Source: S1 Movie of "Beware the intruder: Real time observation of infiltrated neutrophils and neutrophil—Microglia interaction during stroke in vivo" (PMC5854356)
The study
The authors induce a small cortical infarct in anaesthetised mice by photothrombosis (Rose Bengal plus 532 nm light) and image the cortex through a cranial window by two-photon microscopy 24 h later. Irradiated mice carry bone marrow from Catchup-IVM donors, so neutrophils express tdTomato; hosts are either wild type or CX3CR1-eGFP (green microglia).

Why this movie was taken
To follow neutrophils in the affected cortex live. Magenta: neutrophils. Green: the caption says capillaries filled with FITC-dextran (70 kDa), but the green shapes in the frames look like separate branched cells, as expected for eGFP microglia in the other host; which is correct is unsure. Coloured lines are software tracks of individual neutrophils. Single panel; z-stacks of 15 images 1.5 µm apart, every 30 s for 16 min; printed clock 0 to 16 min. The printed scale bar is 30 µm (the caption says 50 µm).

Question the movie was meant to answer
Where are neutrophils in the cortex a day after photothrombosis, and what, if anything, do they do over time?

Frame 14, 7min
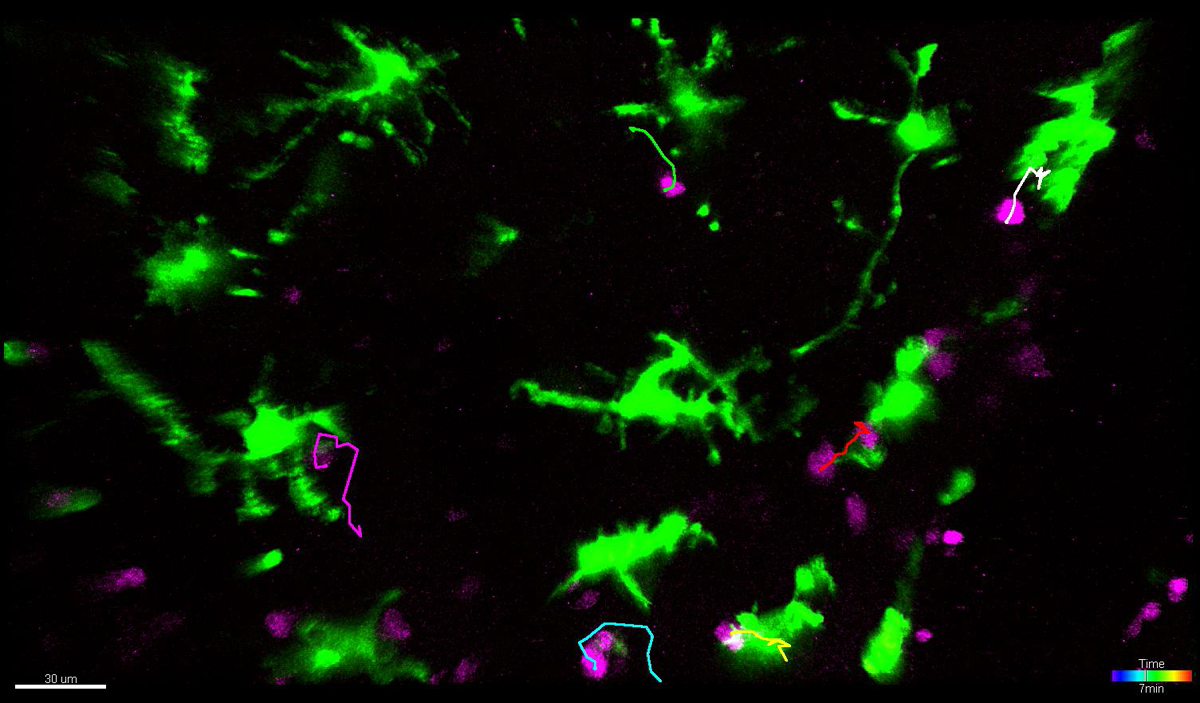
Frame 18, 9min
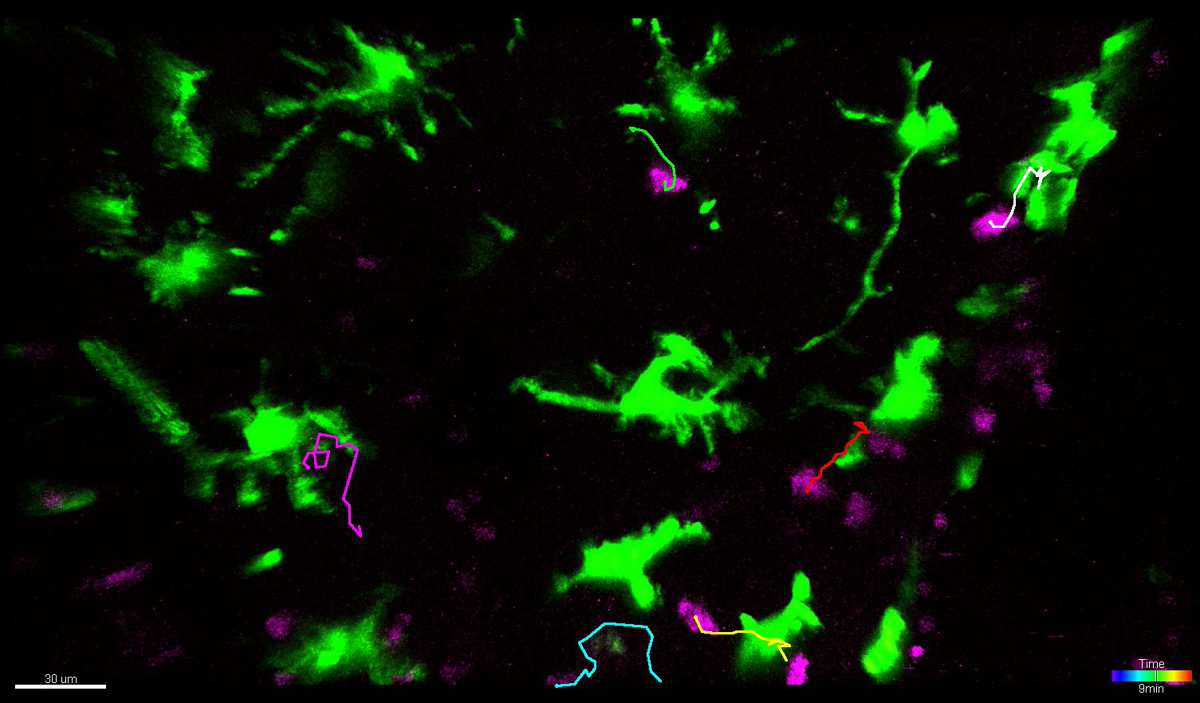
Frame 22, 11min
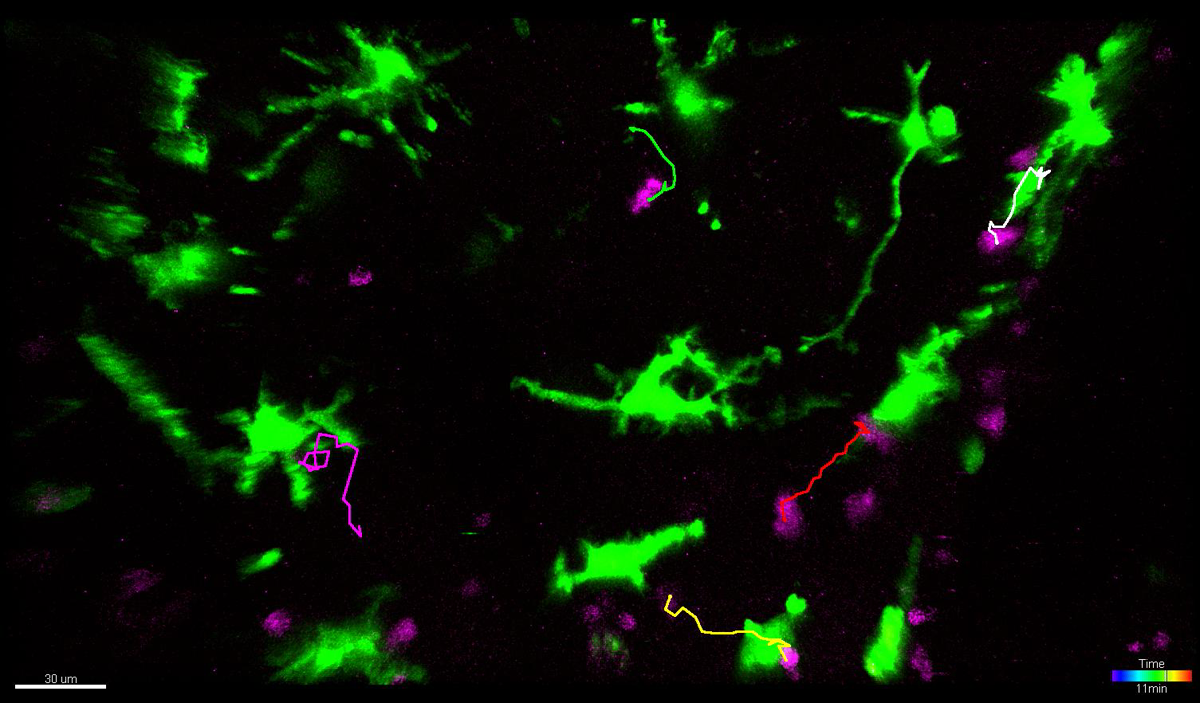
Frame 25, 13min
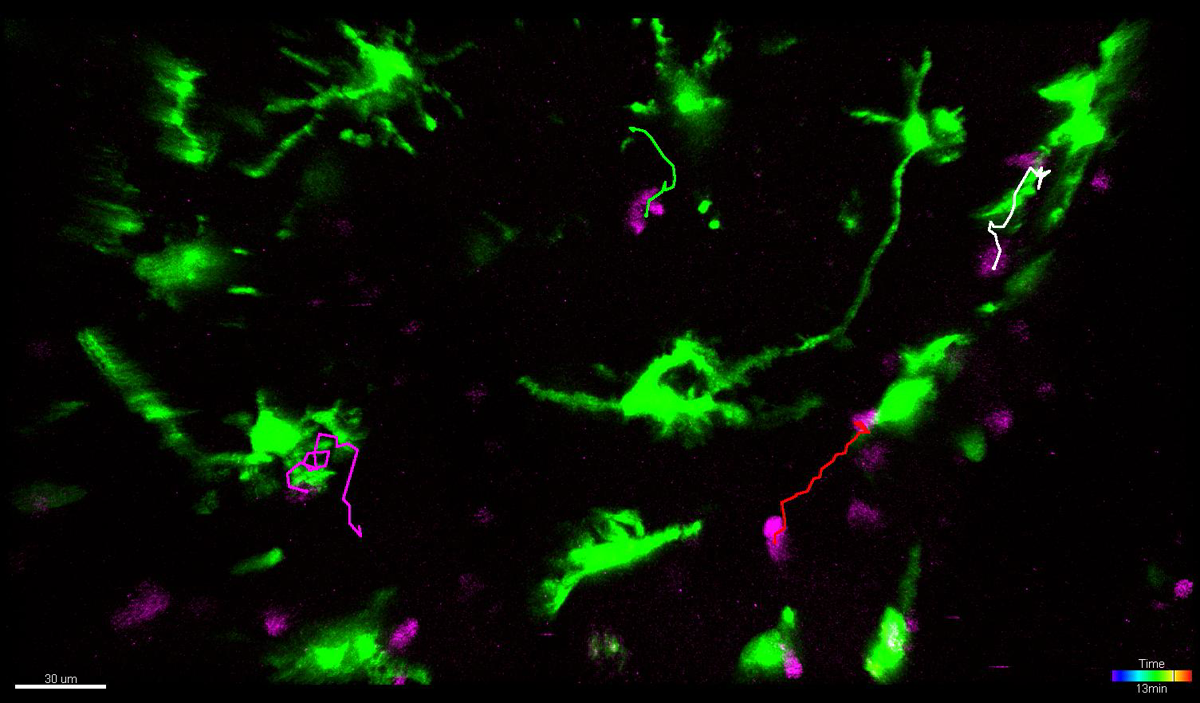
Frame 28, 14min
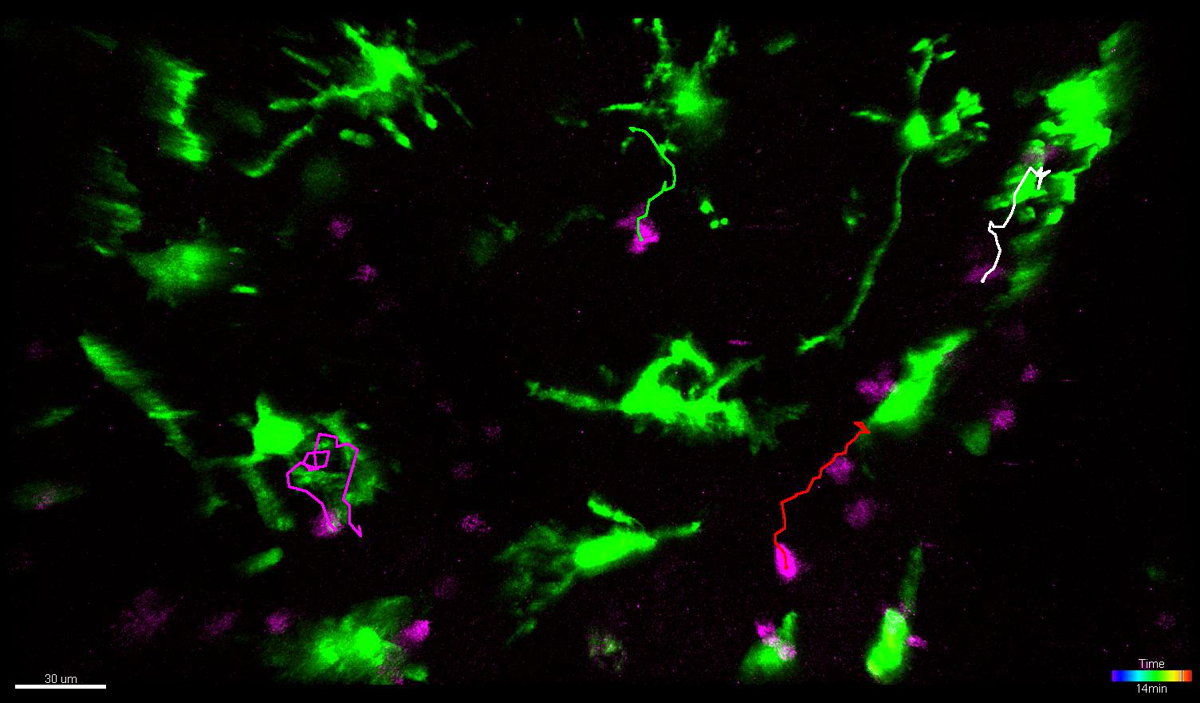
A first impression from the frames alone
Microglia and crawling neutrophils line up along an oblique strip, possibly an unlabelled vessel. Seen: the upper-right cell stretches lobes down toward the stout cell, small labelled patches appear between them (about frames 17-24), and the stout cell becomes more oblique and elongated. The departing neutrophil's straight segment roughly continues this line, the upper-right neutrophil moves roughly parallel to it, and several dim neutrophils lie along its outer side. Inference: two microglia and two neutrophil paths sharing an axis suggests a linear structure such as a venule or its perivascular space. That could explain the queueing and path reuse better than microglial attraction. The notes infer a shared route but do not link it to microglial alignment.

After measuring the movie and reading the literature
Neutrophils line the edge of a dark band
In one movie of a mouse brain a day after a small stroke, 9 of 39 separate neutrophil sites lie along the straight edge of a dark band, about 2 being expected by chance, and the band is probably, but not provably, an unlabelled blood vessel.

What cannot be tested comes first. This field has no vessel label, no basement-membrane label and no depth data, and no other movie shows the same region. Everything below is one field in one recording.

The reader saw two microglia and several neutrophils sharing an oblique axis and guessed at a hidden vessel. The cells largely do what was described. The upper-right microglia-like cell extends lobes toward the stout cell, and green patches enter the gap from about frame 15. The stout cell turns more oblique, but it shortens before lengthening. The dim outer neutrophils do not arrive around frame 9; the magenta display level jumps there.

Raising the faint background shows a straight edge to the right of the strip, where tissue signal falls in both channels. Frame-1 green alone gives nearly the same line (66 against 68 degrees). Neutrophils gather there: 23 of 77 linked tracks, or 9 of 39 separate sites after merging, against about 2 expected; none is tracked inside the dark band. With the strictest choices the count is 5 of 31 against 1.6 (p=0.02). So the row along the edge is seen.

What the band is remains inferred. A few one-frame horizontal streaks occur in it and at its edge but none in adjoining tissue, as fast cells would give. But the band count drops from 14 to 3 as the threshold rises, and the same measure finds none in the large labelled vessel of S4. Signal returns beyond the band only in one corner. I think an unlabelled vessel or its shadow is most likely (0.75); a neutrophil-bordered infarct core is the main rival. Lumen, perivascular space and adjoining tissue cannot be separated, and the kymograph shows no common direction, so crawling is not shown.

The band does not explain everything the reader hoped. The departing neutrophil's path starts about 40 µm inside tissue and diverges from the edge, so queueing and path reuse at the stout cell stay open. Microglia near the edge tend to lie parallel to it, but this rests on two to five cells and depends on threshold.

The paper uses this movie for motile neutrophils mainly beyond the perivascular space and mentions no such edge. Its caption calls green dextran, while S3, a crop of the same recording, is captioned as eGFP microglia. Perivascular and venular neutrophils after stroke are established, as is crawling along brain vessels after LPS. What remains is a live example of a known kind and a caution for reading S1 Movie. The raw z-stack, a plasma dye or a laminin label would settle it.

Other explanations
1. Dark band is infarct core or another non-fluorescent, microglia-free region with neutrophils along its border (0.2, raised). For: neutrophils gather at core borders (PMC6513908); far border weak; S4 control negative. Against: straight edge, no neutrophil tracked inside although cores usually contain them, streaks inside.
2. Slant or z-motion makes the alignment (0.05 for the edge, 0.25 for part of the upper-right cell's stretching). Against: little shear and drift; no depth data to exclude it for that cell.
3. Attraction by microglia or other neutrophils, without a vessel (0.1 for the edge row, about 0.5 for the stout cell's queue and red path). Against for the row: it continues where there are no microglia.
4. Streaks are detector noise or line jitter (0.2). Against: horizontal only, and specks are rarer in the band. For: small counts, threshold-dependent; streaks at the edge itself may be jitter of wall neutrophils.
5. Unseen side branch along the microglial line and red path (0.2): nothing in the pixels shows it.

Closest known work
Nearest opened: PMC6513908 (passages): neutrophils in venular perivascular spaces and parenchyma one day after MCAo, microglia sending prolongations toward them. Same cells and location; fixed sections in the passages read.
PMC7753044 (opened): two-photon movie of neutrophils crawling along the perivascular region of brain vessels after LPS. Closest for live movement; different insult, vessels labelled.
PMC3578720 (opened): neutrophils mostly luminal and perivascular after transient ischaemia; histology.
PMC8818753 (opened): leukocytes adhere to pial venule walls in vivo hours after MCAo; in parenchyma almost all were in capillaries, which speaks mildly against a cortical venule here.
PMC6904330, PMC10976855 (abstracts only): reviews of vessel-associated microglia.
Left as new: only a live example in this photothrombosis movie, which its paper does not mention.

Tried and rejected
Strip itself as the vessel: rejected. Slant or drift as sole cause: not supported. First streak detector was contaminated by scale bar and clock and replaced. S4 as positive control for streaks: negative in its large vessel; one other S4 object's 117 counts are the scale bar. Kymograph: slow, stationary and one-frame spots with no clear common direction, so crawling along the wall is not claimed. Microglial angle test: threshold-sensitive, up to p=0.24. Simple linking over-splits (88 of 165 are single detections), hence the merged-site count; 18 tracks beyond the band in the lower-right corner include possible clock overlay, and the tissue-only null drops them. Remaining p values assume independent sites and equal depth. The edge was fitted after the alignment was pointed out; a background-blind line scan put it in its top two, second by enrichment.

